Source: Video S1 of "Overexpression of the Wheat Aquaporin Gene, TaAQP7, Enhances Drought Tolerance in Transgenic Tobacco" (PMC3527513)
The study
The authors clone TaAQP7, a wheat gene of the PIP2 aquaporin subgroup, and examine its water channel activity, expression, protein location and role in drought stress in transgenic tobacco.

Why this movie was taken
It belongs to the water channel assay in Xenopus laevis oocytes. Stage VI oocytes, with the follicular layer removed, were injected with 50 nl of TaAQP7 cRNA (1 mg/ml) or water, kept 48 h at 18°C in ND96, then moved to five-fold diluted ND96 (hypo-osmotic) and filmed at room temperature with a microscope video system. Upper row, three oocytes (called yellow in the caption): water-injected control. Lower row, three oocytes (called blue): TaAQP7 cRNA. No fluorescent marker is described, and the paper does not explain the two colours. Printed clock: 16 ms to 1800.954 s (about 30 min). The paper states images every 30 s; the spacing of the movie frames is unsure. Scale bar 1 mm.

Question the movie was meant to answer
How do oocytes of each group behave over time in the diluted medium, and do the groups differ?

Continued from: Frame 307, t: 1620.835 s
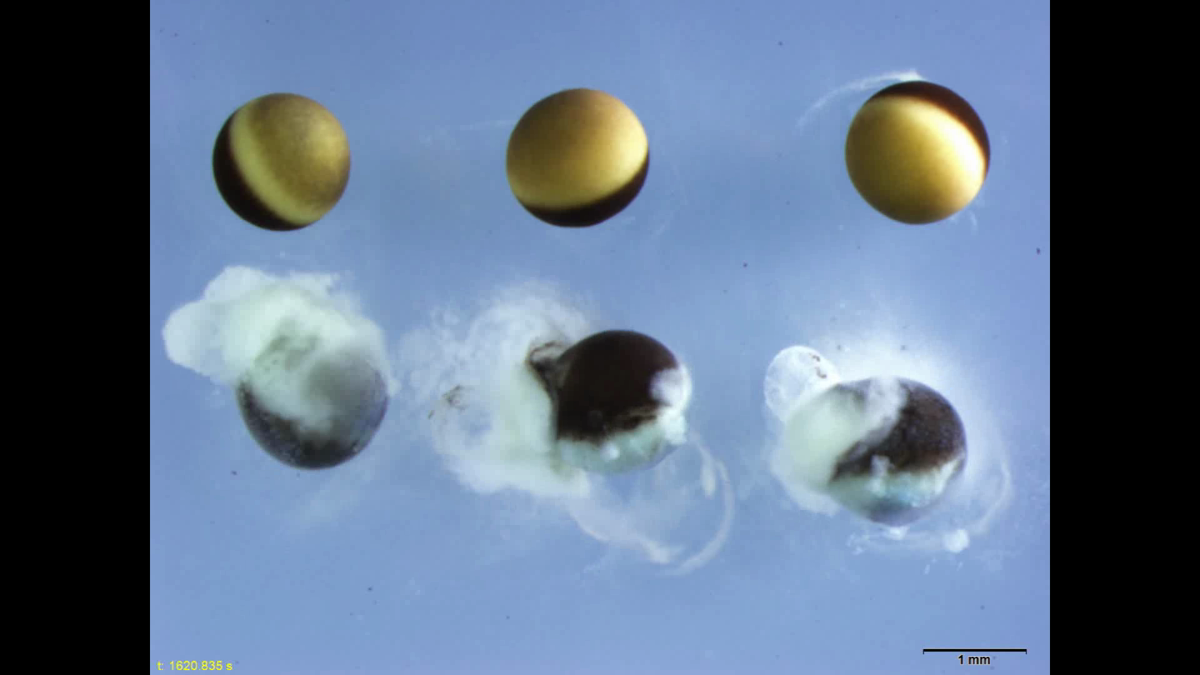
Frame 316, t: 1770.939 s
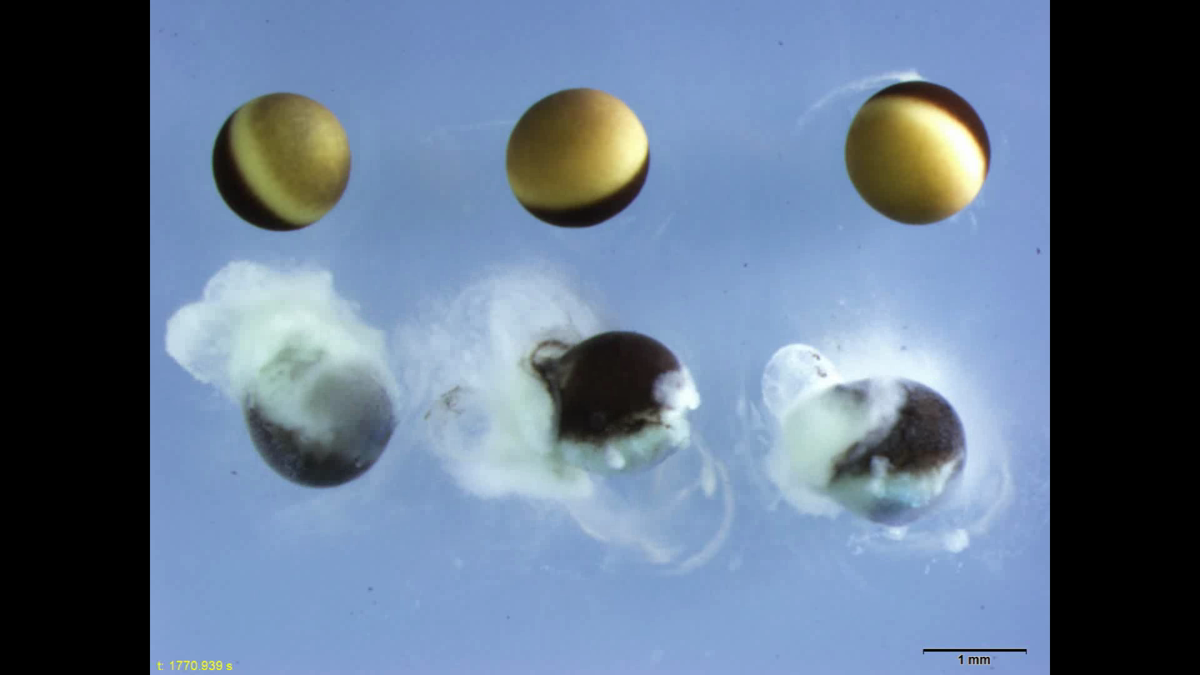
The left-hand TaAQP7 oocyte is being pushed away from its own outflow, probably because more yolk is swelling or emerging between the two. Over an unseen 150 s, the cell body moves about 0.2 mm away from the control row, while the far edge of the outflow barely shifts and the dark patches between them move only part of the way. The body keeps nearly the same orientation, so this looks like a push more than another roll, although settling of the body while the yolk sticks to the dish could also stretch the mass.

The middle cell's haze spreads roughly 0.2 mm farther toward the controls, a pigmented cortical strip opens into a loop at the breach, and the opposite bud turns ragged. The right-hand sphere persists with its flecks, so its boundary is still holding, whether nuclear or plasma membrane.

The controls remain intact after 29.5 minutes, now 5-6% wider than at the start, or about 16-18% in volume. Slow, steady swelling of this kind is what low native water permeability predicts.

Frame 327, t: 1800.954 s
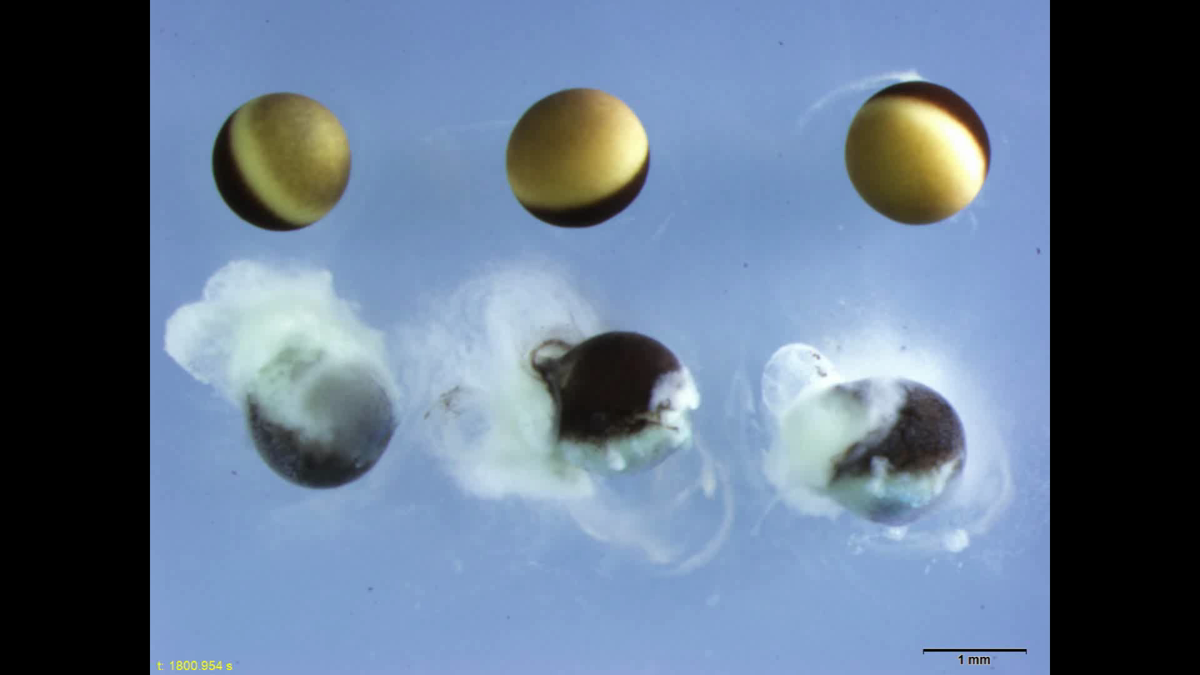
The system has almost settled: over these last 30 s the ruptured TaAQP7 oocytes barely change. The left-hand cell and its outflow shift by only about 0.01-0.02 mm, less than the earlier drift would give if it were steady, so that push came in a bout or is dying away. The middle cell's pigment loop and flecks hold their places, though its bud on the opposite side keeps tearing slightly, with a dark cortical strand now drawn across it. The right-hand sphere keeps its boundary. Expelled yolk now probably spreads mainly by slow dispersal.

All three water-injected oocytes stay whole after 30 minutes, but they are 5-6% wider than at the start, or about 16-19% in volume. Slow, linear swelling without rupture is also reported for water-injected Xenopus oocytes elsewhere, there over 10 minutes (PMC13332306). All three TaAQP7 cells swelled early and ruptured by about 390 s. This strongly fits functional TaAQP7 water pores, though three cells per group and the unexplained hue difference leave a batch effect possible.

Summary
Each oocyte acts as an osmometer: five-fold dilution draws water in, and membrane permeability sets the swelling rate. The TaAQP7 oocytes swelled from the first minute, about 4% in diameter by 120 s and roughly 30% in volume before failing. Pale weak points appeared from about 300 s, the first yolk escaped by 330 s, and all three had ruptured by 390 s. Cohesive yolk then oozed out and slowly dispersed, pulling pigmented cortex with it. A translucent sphere emerged from one cell by 1170 s, and another cell toppled beside its own yolk by 1620 s.

The controls swelled too, but slowly and steadily. Measured against the first frame, they widened about 2% by 540 s, 3-4% by 1170 s and 5-6% by 1800 s, or roughly 16-19% in volume. Single 30 s steps are too small to see, so this growth shows only over longer intervals. It fits the slow, linear swelling without rupture reported for water-injected Xenopus oocytes (PMC13332306). They stayed intact, probably because they had not reached the volume at which the TaAQP7 cells failed.

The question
The movie clearly shows that the groups differ. The 16 ms and 120 s frames show all three TaAQP7 oocytes enlarging while controls barely change; the 300-390 s frames show rupture; the 540, 1170 and 1800 s frames show intact, slowly swelling controls. Over the first 300 s TaAQP7 cells gained about 6% of volume per minute against about 0.7% in controls, roughly an eight- to ten-fold difference.

It answers the mechanism only partly. Functional TaAQP7 water pores are the simplest explanation, and bullfrog oocytes expressing the known water channel AQP1 also break within about 5 minutes in dilute medium (PMC5936062). But the movie shows no protein, has three cells per group, and leaves the hue difference, and so a possible batch effect, unexplained.

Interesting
1. The TaAQP7 cells failed at similar volume gains, the middle and right-hand ones at several sites, some along the pigment boundary. This could mark a shared area limit and a weak cortical zone; needle wounds may contribute. Confidence is moderate for the limit, low for the zone. Test: mark injection sites, vary dilution, and see whether rupture follows volume or time, with and without the vitelline envelope.

2. The sphere, about 0.7 mm wide, kept its boundary for over ten minutes. It may be a germinal vesicle, swollen about five-fold from its usual 0.4 mm diameter (PMC2877800) in volume, or a membrane bleb. Confidence is low to moderate. Test: label DNA or a nuclear pore protein, or inject a nuclear-targeted fluorescent protein.

3. All three TaAQP7 cells rolled or moved within 120 s, before visible rupture, while the controls kept their orientation. Swelling may alter balance or adhesion, since water uptake could shift the buoyancy of the yolk-poor animal half; local flow or looser attachment could do the same. Confidence is low. Test: randomise cell positions, film from the side, and block water entry with an isosmotic sucrose bath.

